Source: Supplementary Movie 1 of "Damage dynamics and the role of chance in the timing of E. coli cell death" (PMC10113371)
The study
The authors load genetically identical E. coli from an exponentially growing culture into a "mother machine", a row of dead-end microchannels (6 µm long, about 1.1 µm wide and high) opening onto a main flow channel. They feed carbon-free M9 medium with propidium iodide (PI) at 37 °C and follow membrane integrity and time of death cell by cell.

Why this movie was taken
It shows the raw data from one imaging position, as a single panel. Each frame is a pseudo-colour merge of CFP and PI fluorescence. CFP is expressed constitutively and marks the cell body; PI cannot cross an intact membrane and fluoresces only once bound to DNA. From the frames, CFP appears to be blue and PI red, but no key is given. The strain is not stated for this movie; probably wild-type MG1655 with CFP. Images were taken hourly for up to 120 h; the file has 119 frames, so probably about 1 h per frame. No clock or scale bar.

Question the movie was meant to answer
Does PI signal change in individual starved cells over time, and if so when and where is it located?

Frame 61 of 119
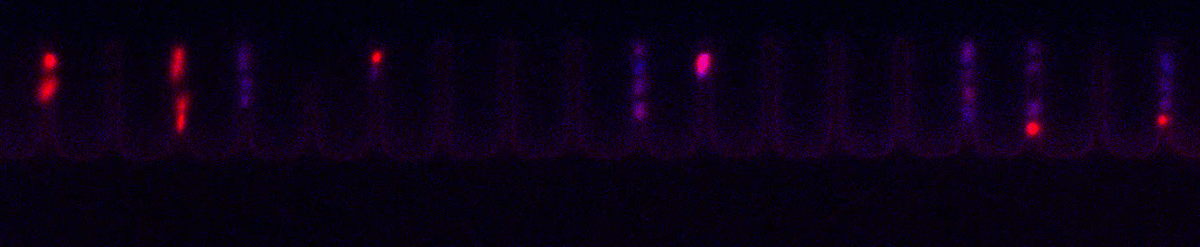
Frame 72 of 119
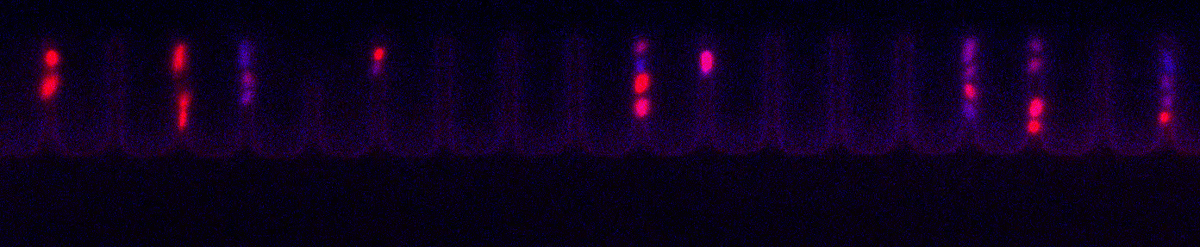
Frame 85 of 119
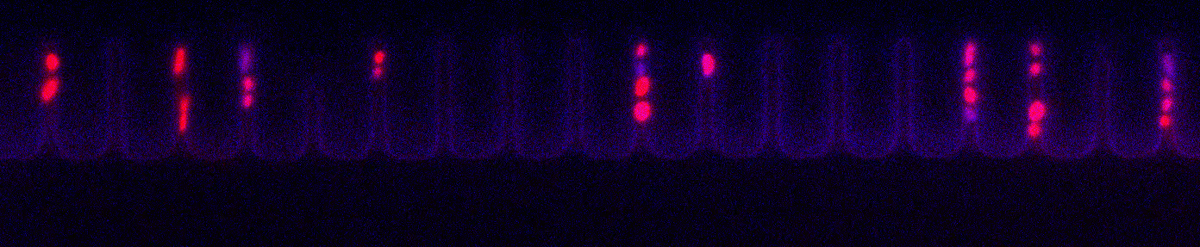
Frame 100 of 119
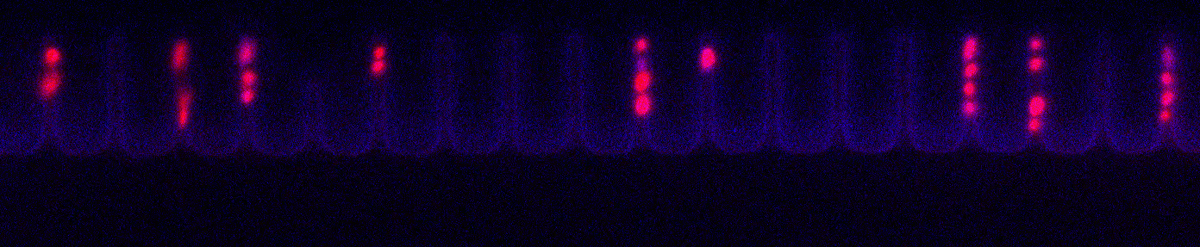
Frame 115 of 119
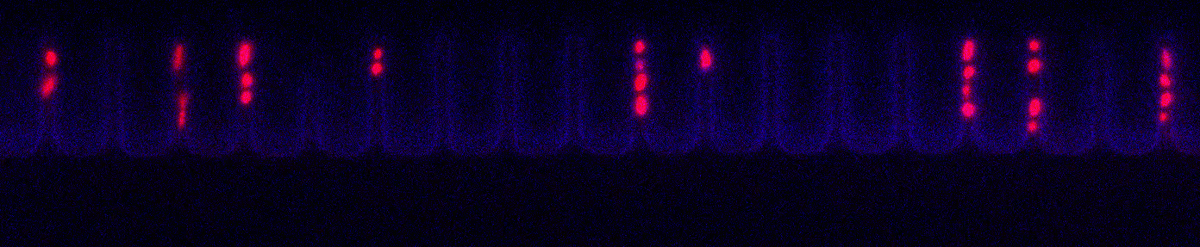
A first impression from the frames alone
Sudden CFP loss disappears once most cells have begun to leak. Seen: all nine abrupt CFP losses fall by frame 67, while PI uptake steepens in most survivors at about frames 58-71 and none of them later loses CFP in one step. Inference: a cell that becomes permeable to small molecules could lose its ion gradients and turgor, leaving little pressure to tear the envelope, so early leakage may protect against bursting. The alternatives are two different kinds of damage, or a late shared cause such as energy exhaustion or accumulated light. Five of the nine abrupt cases leaked PI first, so any protection is incomplete.

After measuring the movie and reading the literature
Starved bacteria stop bursting late; leaking isn't protection
In one movie of starving E. coli, 9 of 27 tracked cells lost their fluorescent protein almost at once, all in the first 67 hours, while the other 18 became dye-permeable and lost it only gradually, but nothing measured shows that leaking protected those cells from bursting.

Limits first: one position, 27 partly sibling cells, nine events, no second movie. Turgor, light and energy could not be tested, and the proposed protection found no support where it could be.

The observation holds. After correcting drift and subtracting the climbing CFP haze with empty channels, 9 of 27 cells lose CFP abruptly between frames 15 and 67, most between two consecutive hourly frames, while neighbours stay bright. The other 18 become PI-positive, 17 of them late, and their CFP only fades. None has a drop above half after frame 67, and injected losses were found 18 of 18 times up to frame 115. Two slow cells drop by about a quarter during their fast PI rise, so the split is not perfectly clean.

If leaking protected cells, leaky cells should be under-represented among those about to burst. They are not. Compared at the same age, 4 losers were already leaky where 1.49 were expected (z 2.61; similar at other thresholds). But if the leak must be five frames old, it is 2 against 1.19, no clear effect. The next loser's PI also rises faster (p=0.001, or 0.023 without the three late losers), yet its level nine or more hours ahead says nothing. Leaking is therefore neither shown to protect nor shown to be a lasting risk; rising PI may be the first hour or so of the same failure.

Why do abrupt losses stop? Frame 67 is simply the last event. With full follow-up, none later has probability 0.015; if half-saturated PI ends a cell's risk, 0.29, with 1.3 events expected. Running out of intact cells may suffice. A shift with age remains possible: leaky cells had 4 losses in 147 hours up to frame 67 and none in 539 afterwards, but the per-cell test gives p from 0.026 to 0.54 with threshold. Slow cells also take 12-31 h to fill with PI in 17 of 18, against 1-3 h in 8 of 9 losers. That rupture and death lie behind these signals is inferred.

The source paper plots PI, not CFP, in every figure viewed; its PI uptake accelerates with age and is higher near death. Batch work on starved E. coli finds permeable envelopes harmful, turgor drives beta-lactam lysis, and one starvation study saw no lysis but light harm. What may be new is the two patterns of CFP loss.

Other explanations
1. Early leakage removes turgor and protects (first reader's). For: 0 step losses in 539 leaky cell-hours at frames 68-100; F1 leaked from about frame 15 and kept CFP about 100 frames (n=1). Against: before 67 leaky cells are over-represented among losers (z 2.15-2.84), falling to no clear effect at 5-frame lag. No lag or threshold tried showed a protective direction. The needed test, turgor or osmotic shock, cannot be run; lengths and widths were too contaminated by neighbours and background, with only F1 shrinking (30.7->25 px). About 10%.
2. Frailty: weak cells are used up early. For: losers are a third of cells and shared by siblings in two channels. Against: events at both 15-39 and 61-67; no marker found. About 15%.
3. Shared late change (energy, accumulated light) making failure gradual. For: 17 of 18 slow cells reach 25% PI at 54-83 h. Against: no dark or dose control, so untested. About 13%; compatible with the best explanation.
4. Falling CFP contrast hides late events. Against: injected losses recovered 18/18 at every frame tested. About 2%.
5. Post hoc cutoff and chance: p 0.015-0.29 depending on censoring; cannot be dismissed for timing alone.

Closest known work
Nearest: PMC10113371 (source, opened). Same cells, same PI kinetics, PI uptake higher near death. Left as new: 9 of 27 cells lose CFP abruptly and 18 of 27 keep it through slow PI entry.
PMC9728487 (passages opened): envelope integrity and ion permeability set the death rate of carbon-starved E. coli; osmo-balanced medium lowers death about fourfold, an ionophore raises it 2.8-fold. Same: leak is harmful. Differs: batch viability, no single-cell protein loss; does not test bursting.
PMC8372035 (passages opened): turgor robustly modulates beta-lactam lysis of single E. coli, mechanosensitive channels do not because solute outflow is too slow. Same: turgor premise. Differs: antibiotic lysis.
PMC13639054 (passages opened): carbon-starved E. coli in microfluidics; 95% regrow after 25 h, no lysis observed, fluorescence light raised the non-regrowing fraction at 60 h. Same: setting. Differs: no abrupt loss seen; supports the light rival.
PMC5007472 (abstract only): real-time PI perfusion of single Corynebacterium.
Eight searches of open titles and abstracts found no report of abrupt versus gradual cytoplasmic protein loss in starved bacteria with live PI; that is limited evidence of absence.

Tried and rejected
Contrast loss (rejected, 18/18 injected steps recovered). Frame-wide brightness dips, handled by normalising to slow cells. Length and width as turgor measures: uninformative. Leak as an advance warning: significant near the event, not at 5 frames' lag or 9-12 frames ahead, so the earlier wording 'warns of bursting' was narrowed. A crude eightfold rate ratio was replaced by an age-matched test because leaky hours are also later hours. Age switch after leak: depends on threshold. Final PI plateau does not separate groups (115-197 v 112-204).

